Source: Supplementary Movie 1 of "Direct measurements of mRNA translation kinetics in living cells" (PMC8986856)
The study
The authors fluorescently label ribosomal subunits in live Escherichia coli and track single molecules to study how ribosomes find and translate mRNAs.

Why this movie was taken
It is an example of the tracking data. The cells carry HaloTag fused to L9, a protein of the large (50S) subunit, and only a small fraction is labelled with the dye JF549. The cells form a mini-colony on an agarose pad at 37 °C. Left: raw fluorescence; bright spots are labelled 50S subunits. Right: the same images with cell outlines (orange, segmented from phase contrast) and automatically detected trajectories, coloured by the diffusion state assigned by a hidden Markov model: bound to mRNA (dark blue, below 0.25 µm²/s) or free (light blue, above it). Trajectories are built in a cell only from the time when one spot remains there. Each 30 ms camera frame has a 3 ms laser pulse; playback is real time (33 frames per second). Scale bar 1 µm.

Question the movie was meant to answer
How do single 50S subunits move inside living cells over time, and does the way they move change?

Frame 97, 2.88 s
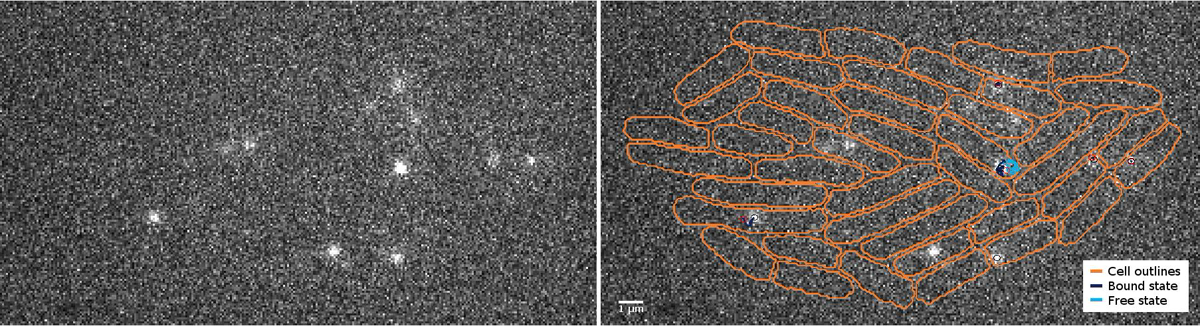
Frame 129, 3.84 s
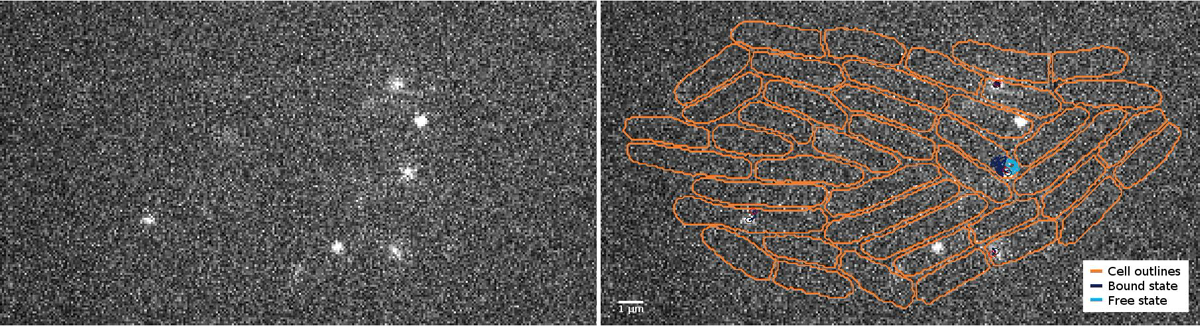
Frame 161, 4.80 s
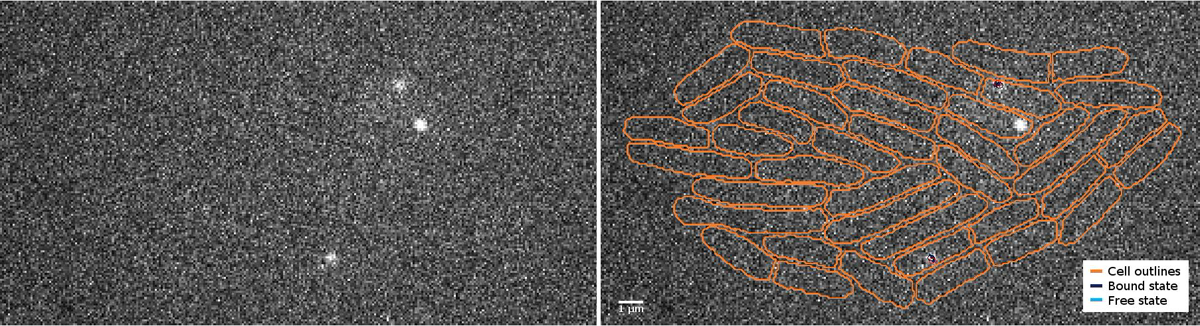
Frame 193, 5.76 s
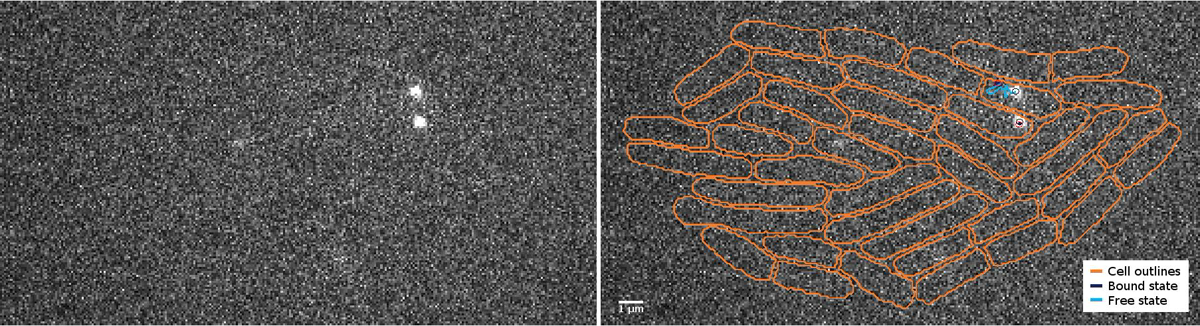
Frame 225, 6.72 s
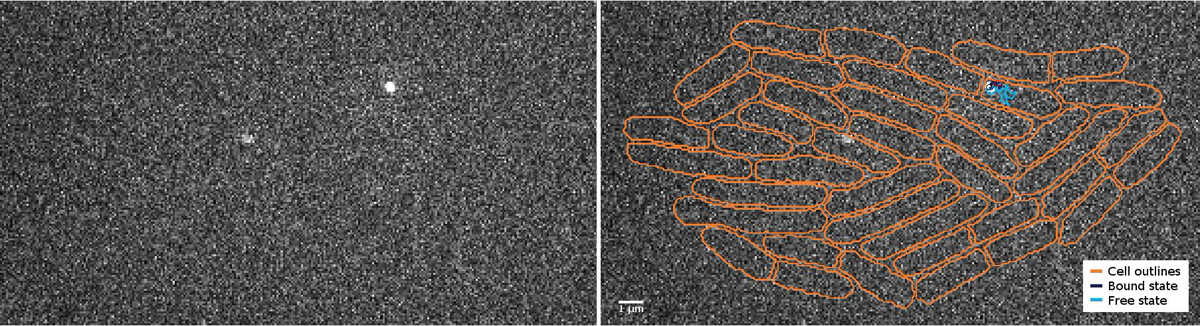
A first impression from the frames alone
A newly stopped 50S subunit is far more immobile than an ordinary polysome. Seen: a moving subunit stops at about 3.05 s and stays within about 0.1-0.2 µm for about 3 s, while subunits drawn as bound elsewhere drift 0.25-0.5 µm in shorter times. Established (cited in the notes): polysomal ribosomes diffuse at about 0.02 µm²/s, which without confinement would give about 0.5 µm in 3 s. Inference: this complex is tethered or trapped, perhaps by co-translational membrane insertion, by attachment to DNA through RNA polymerase, or in a crowded pole. A single bound state would hide such a class.

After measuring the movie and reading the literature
One ribosome subunit that barely moves once stopped
In one bacterium a large ribosomal subunit appears to stop near the cell end and then creeps at least five times more slowly than 15 of the 19 other spots tracked in the movie, at the slow end of a range of bound states that the source paper already fits and discusses.

What could not be tested comes first. The mechanism needs perturbations or markers that this movie lacks, and there is no second movie. The test for confinement was run and is undecided: simulated confined tracks pass it in 52% of runs and unconfined ones in 10%.

The observation itself holds for one molecule. In the cell just above the tracked pair, a faint, moving signal gives way at frame 102 to a sharp spot near the right cell end, which lasts until frame 205. Over 104 frames it stays within 0.17 µm of its mean, with an rms radius of 0.074 µm by two localizers.

It is unusually slow: D = 0.0034 µm²/s (0.0021-0.0058). Of 19 other long tracks, 16 are significantly faster, two cannot be distinguished from it, and one fixed spot is slower. Over short windows the contrast weakens: 7 of 27 windows from other tracks are as compact as its loosest one.

It is not fixed. Its mean squared displacement rises from 4.3 to 14.3 x10^-3 µm² by 0.9 s, whereas the fixed spot stays at 1.1-1.6. It then levels at 12.9 by 1.5 s, which leans toward confinement, but 19% of unconfined simulations are as low.

That one molecule stopped is inferred. The spot has the brightness of another single spot, and no separate cloud remains in that cell end. Against this, the light there rises from about 26,000-31,000 to 38,000 units at the stop, and early localization is poor; focus and aperture loss could explain the rise, but a second label is not excluded.

The likeliest cause is a heavy polysome at the slow end of a broad range. A tether remains possible; related work found SRP-ribosome complexes, nearly half at the membrane, diffusing at about 0.05 µm²/s, so membrane binding alone need not give such slowness.

The source paper largely anticipates this. It expects a continuum down to polysomes perhaps tethered to chromosome or translocon, plots several L9 states near zero, and shows that models with more states fit far better. About 0.15-0.17 of its L9 segments fall in the lowest mobility bin. The two-state colouring is coarse-graining for kinetics, so the slow class is not hidden. What is left is a long-lag view of one track, which the movie draws only from about frame 166. That is a modest addition.

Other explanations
1. Tether to translocon or chromosome, or caging in the pole: about 18%. For: MSD levels off between lags 30 and 50; at lag 50 the value (12.9 x10^-3) is nearer the simulated confined median (11.6) than the unconfined one (20.5). Against: 19% of unconfined simulations are as low, and confinement is not significant. The spot lies inside the outline about 0.4 µm from the end, not on the side wall in projection; membrane above or below cannot be excluded.

2. A second label switching on, or a molecule coming into focus: about 10%. For: the pre-stop signal is blurred, and light in the cell end rises from 25,600 (frames 81-90) and 30,900 (91-101) to 38,000, against a background of about 5,500. Against: no separate cloud remains in that cell end after the stop (a check averages), and the spot has single-spot brightness. The rise could be aperture and focus loss, but this is not proven.

3. Dye stuck outside the cytoplasm: about 2%. Against: mobile signal beforehand and motion above the fixed reference.

4. Stage drift or tracking error: excluded as the cause of low mobility.

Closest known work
Nearest: PMC8986856 (source, opened). Same subunit; slow states fitted, tethering proposed. Left as new: only the long-lag description of one stopped 50S.

PMC4488752 (opened, passages): 30S tracking review; polysomes about 0.02 µm²/s with a variable number of 70S; single-molecule D histograms and a test for tethering or caging described. Differs: 30S; no single stopped 50S in the passages read.

PMC6338858 (opened, passages): 30S, untreated mean 0.042 µm²/s; LL-37 makes the peak of the distribution match a stationary population. Differs: drug-induced; tracks cut at six steps.

PMC8120034 (opened, passages): Shewanella L1; slow/static fraction 32% at 0.037 µm²/s, attributed to translating ribosomes and ribosomes at translocons. Differs: species, and about ten times faster than this molecule.

PMC9499511 (opened, passages): SRP-ribosome state at about 0.05 µm²/s with 44% at the membrane; membrane binding therefore need not give unusually low D.

PMC9670183 (opened, passages): B. subtilis confined-motion maps. PMC7298701 and PMC7936356 opened, less relevant.

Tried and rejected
MSD flat at the localization error throughout: rejected, MSD roughly triples by lag 30. Confinement: neither shown nor excluded. My earlier wording that the target is simply continuous with the rest was narrowed: track 3, whose interval overlaps, is nevertheless significantly faster (2 x log-likelihood ratio 5.2). Stage drift: fixed reference rms radius 0.024 µm; correlation with a contemporaneous track -0.19 and -0.37, n=38. The (531,161) spot as a second stopping subunit: no visible precursor and dimmer (13,000 units), so stuck dye is plausible; reference only. Integer-peak MSDs for the target are dominated by saturated-pixel noise and were discarded.

